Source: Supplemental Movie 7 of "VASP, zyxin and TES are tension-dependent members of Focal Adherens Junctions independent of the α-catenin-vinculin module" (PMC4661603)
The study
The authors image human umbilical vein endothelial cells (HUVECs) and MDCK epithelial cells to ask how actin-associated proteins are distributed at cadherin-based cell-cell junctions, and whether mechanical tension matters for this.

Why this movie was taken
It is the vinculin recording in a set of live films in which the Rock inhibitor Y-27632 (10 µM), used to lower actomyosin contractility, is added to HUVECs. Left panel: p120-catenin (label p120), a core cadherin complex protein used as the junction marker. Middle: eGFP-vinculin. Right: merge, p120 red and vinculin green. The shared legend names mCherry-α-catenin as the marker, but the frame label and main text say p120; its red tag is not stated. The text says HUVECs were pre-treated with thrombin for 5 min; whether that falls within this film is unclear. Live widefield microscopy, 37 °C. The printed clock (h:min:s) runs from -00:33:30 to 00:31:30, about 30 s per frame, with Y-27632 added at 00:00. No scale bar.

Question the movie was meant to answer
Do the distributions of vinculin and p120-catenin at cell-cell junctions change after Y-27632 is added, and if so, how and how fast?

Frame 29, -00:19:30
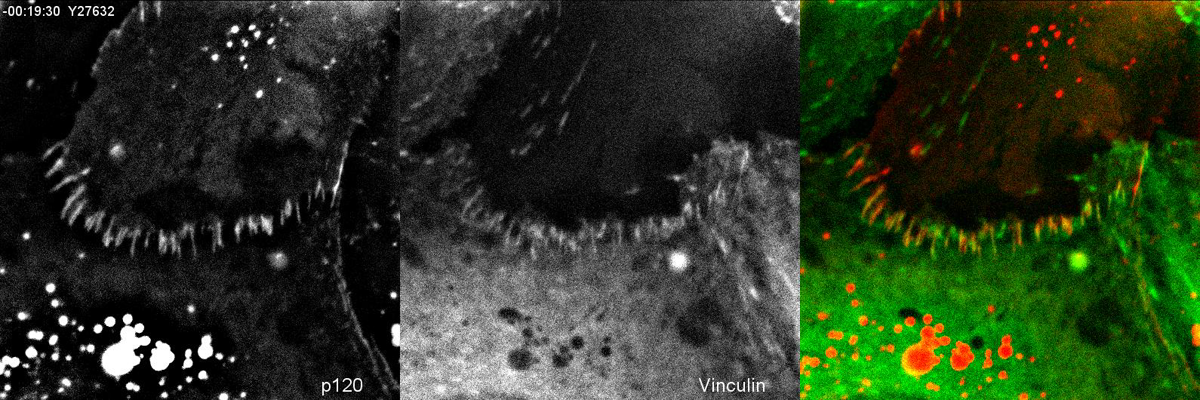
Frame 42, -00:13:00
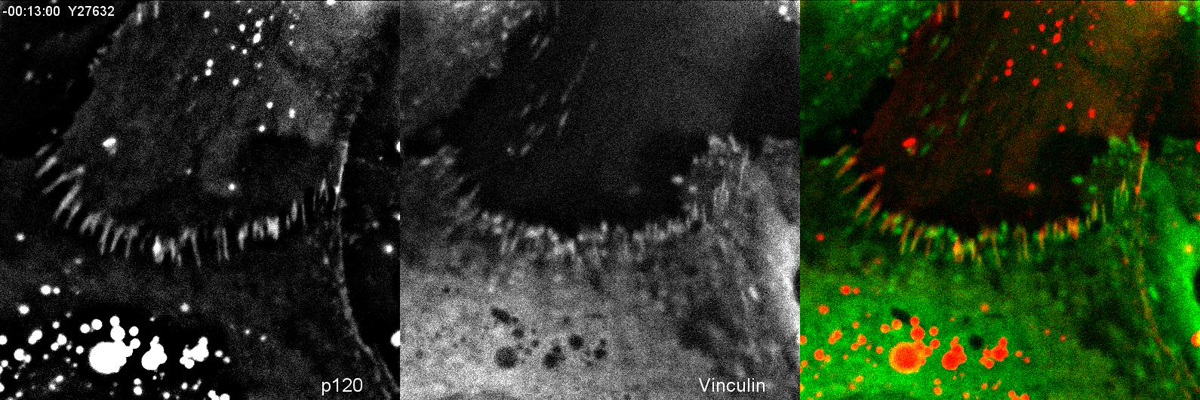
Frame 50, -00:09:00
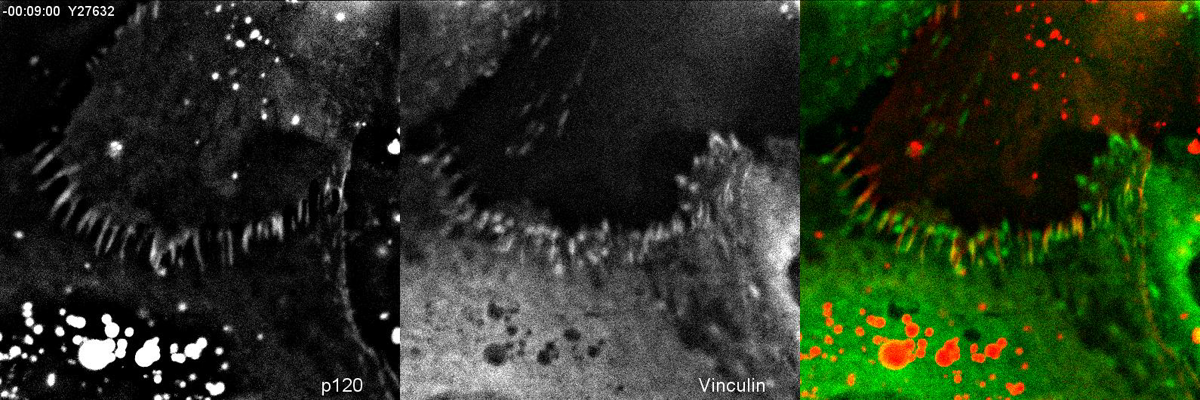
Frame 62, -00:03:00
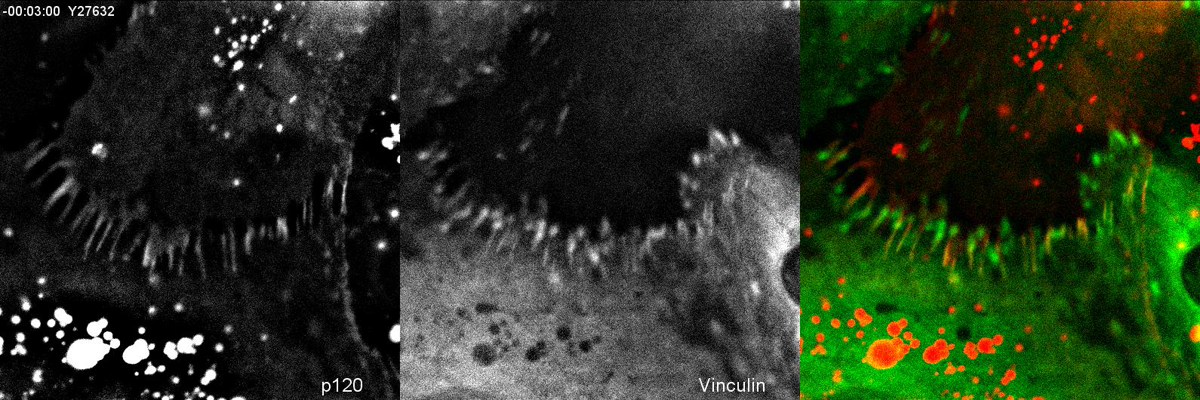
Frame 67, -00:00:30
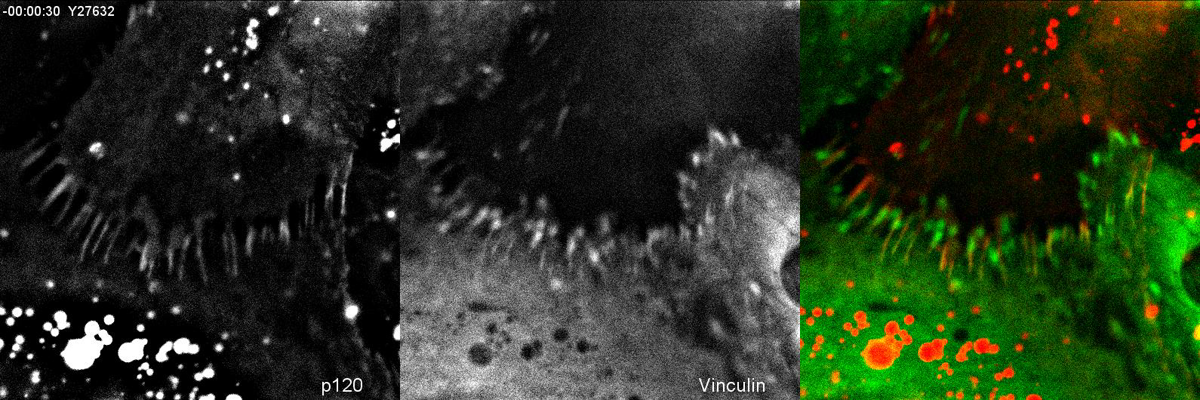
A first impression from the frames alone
New vinculin spots alternate with p120 fingers instead of coating them. Seen: at the start vinculin lies along the fingers; after -20:30 many of the brightest spots sit beside or between them, and these fade fastest after the drug while thin traces on some fingers last longer. Inference: the margin may build focal adhesions interdigitated with focal junctions, so cell-cell and cell-substrate load are spatially interleaved and may trade off. Two vinculin pools with different release rates would confuse any junction-only measurement.

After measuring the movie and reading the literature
New vinculin spots appear beside cell-cell junction fingers
At one cell border in one film, some new spots of the adhesion protein vinculin (about 7 of the 30 brightest per frame) appear beside the finger-shaped cell-cell junctions before a relaxing drug is added, possibly as adhesions to the dish, while most bright vinculin stays on the fingers.

What cannot be tested comes first. No movie carries a matrix-adhesion marker, no other movie images vinculin, and a phase scan for true alternation was not run. The claim kept is narrow: at one border in one film, vinculin spots without p120 contrast appear beside the junction fingers.

At the start, vinculin lies on the p120-rich fingers joining the dim central cell to brighter neighbours. From about frame 27, rounder spots build up beside and between fingers. Of the 30 brightest peaks per frame, off-finger ones rise from 2-3 to 6-8; just before the drug 14 of 49 detected peaks, and 4 of the brightest 10, are off-finger. Channel offset is at most about one pixel, and p120 contrast was steady while the rise happened, though it fell later.

Several results go against the first reader's wording. On-finger vinculin brightens too, its correlation with p120 only falls from 0.62 to 0.48, and off-finger peaks stay far below the 70% of band area without p120. This is an added minority, not alternation in place of coating. The bias to the central-cell side is weak. In five other movies the automated share shows no repeat, including two thrombin films; only by eye does the zyxin film show plaques without alpha-catenin, mainly at finger ends.

The onset coincides with a modest stage jog and the loss of a parked debris blob. A fluid addition is plausible; whether it was thrombin is unknown, and the stated 5-minute pre-treatment does not match a 20-minute gap.

My best reading is peripheral substrate adhesions of the neighbours under lamellae beside the fingers, because similar spots line the right-hand cell's lamella edge away from fingers. Against it, plaques inside that cell (n=7) mostly survive the drug while border spots vanish. The main rival is a displaced pool within the junction, which the paper's super-resolution data allow.

Which pool fades faster is undecided. Fixed-site tracking says on-finger goes first (24 versus 14 sites); re-detecting fingers says it lasts longer, as the eye suggests. The stage jump at drug addition may bias tracking. Both are nearly gone by 4-6 minutes. A load trade-off is untested.

The paper's decay plot uses a junction mask and what I read does not describe these spots. Separate junctional and matrix anchors in HUVECs are known, as is integrin at junctional lamella borders; the key earlier vinculin paper could not be read. What is left as new is the live appearance of such spots beside the fingers at this border.

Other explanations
1) Vinculin within the junction but displaced from p120 (actin-side pool, or cadherin complexes poor in tagged p120), about 25%. For: the paper's SIM gives R=0.27 for vinculin against alpha-catenin and argues for distinct hot spots in FAJs; loss with the junctional pool within 4-6 min. Against: similar spots at a lamella edge without fingers.
2) Focus shift near frame 27 revealing existing adhesions, about 8%. For: a jog there. Against: p120 contrast unchanged (82.7 to 81.1), Perfect Focus used, growth continues about 15 min.
3) Debris or bleed-through, about 4%: floating blobs last single frames; green finger signal vanishes while red remains.
4) Channel misregistration, under 3%.
Two pools with different release rates is an added claim that cannot be decided: the sign depends on the method.

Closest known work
Nearest opened: PMC2845098 (keyword passages): in HUVECs, discontinuous junctions and paxillin/talin/FAK focal adhesions are separate structures anchoring stress fibres in different areas. Same: junction and substrate anchors distinct. Left as new: live appearance of vinculin spots beside the fingers, within a few pixels, at one border.
PMC13137838 (keyword passages): HUVEC, integrin beta1 at extending JAIL borders; vinculin and integrins recruited to junctions under shear. Same: matrix receptors at junctional lamella edges. Different: stimulus, no finger/spot arrangement in passages read.
PMC4947187 (keyword passages): vinculin at FAJs follows VE-cadherin. Different: no off-finger vinculin in passages read.
PMC7815704 (JAIL review): no match to the search terms.
PMC3307691 (original vinculin-FAJ paper): not available; the likeliest place for a prior report.

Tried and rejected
Channel-offset search: no misregistration. First peak tracking missed many obvious spots through its distance criterion and was discarded (it too had on-finger falling sooner, p=0.15); a second run crashed; a check replaced both. Half-time difference not accepted, because tracking and per-frame re-detection disagree in sign. Off-finger share in five other movies: no repeat. Late post-drug rises rejected as near-noise. Not run, call budget spent: border phase scan for true alternation, spot ownership, spot shape, focus check on the central cell's own plaques.

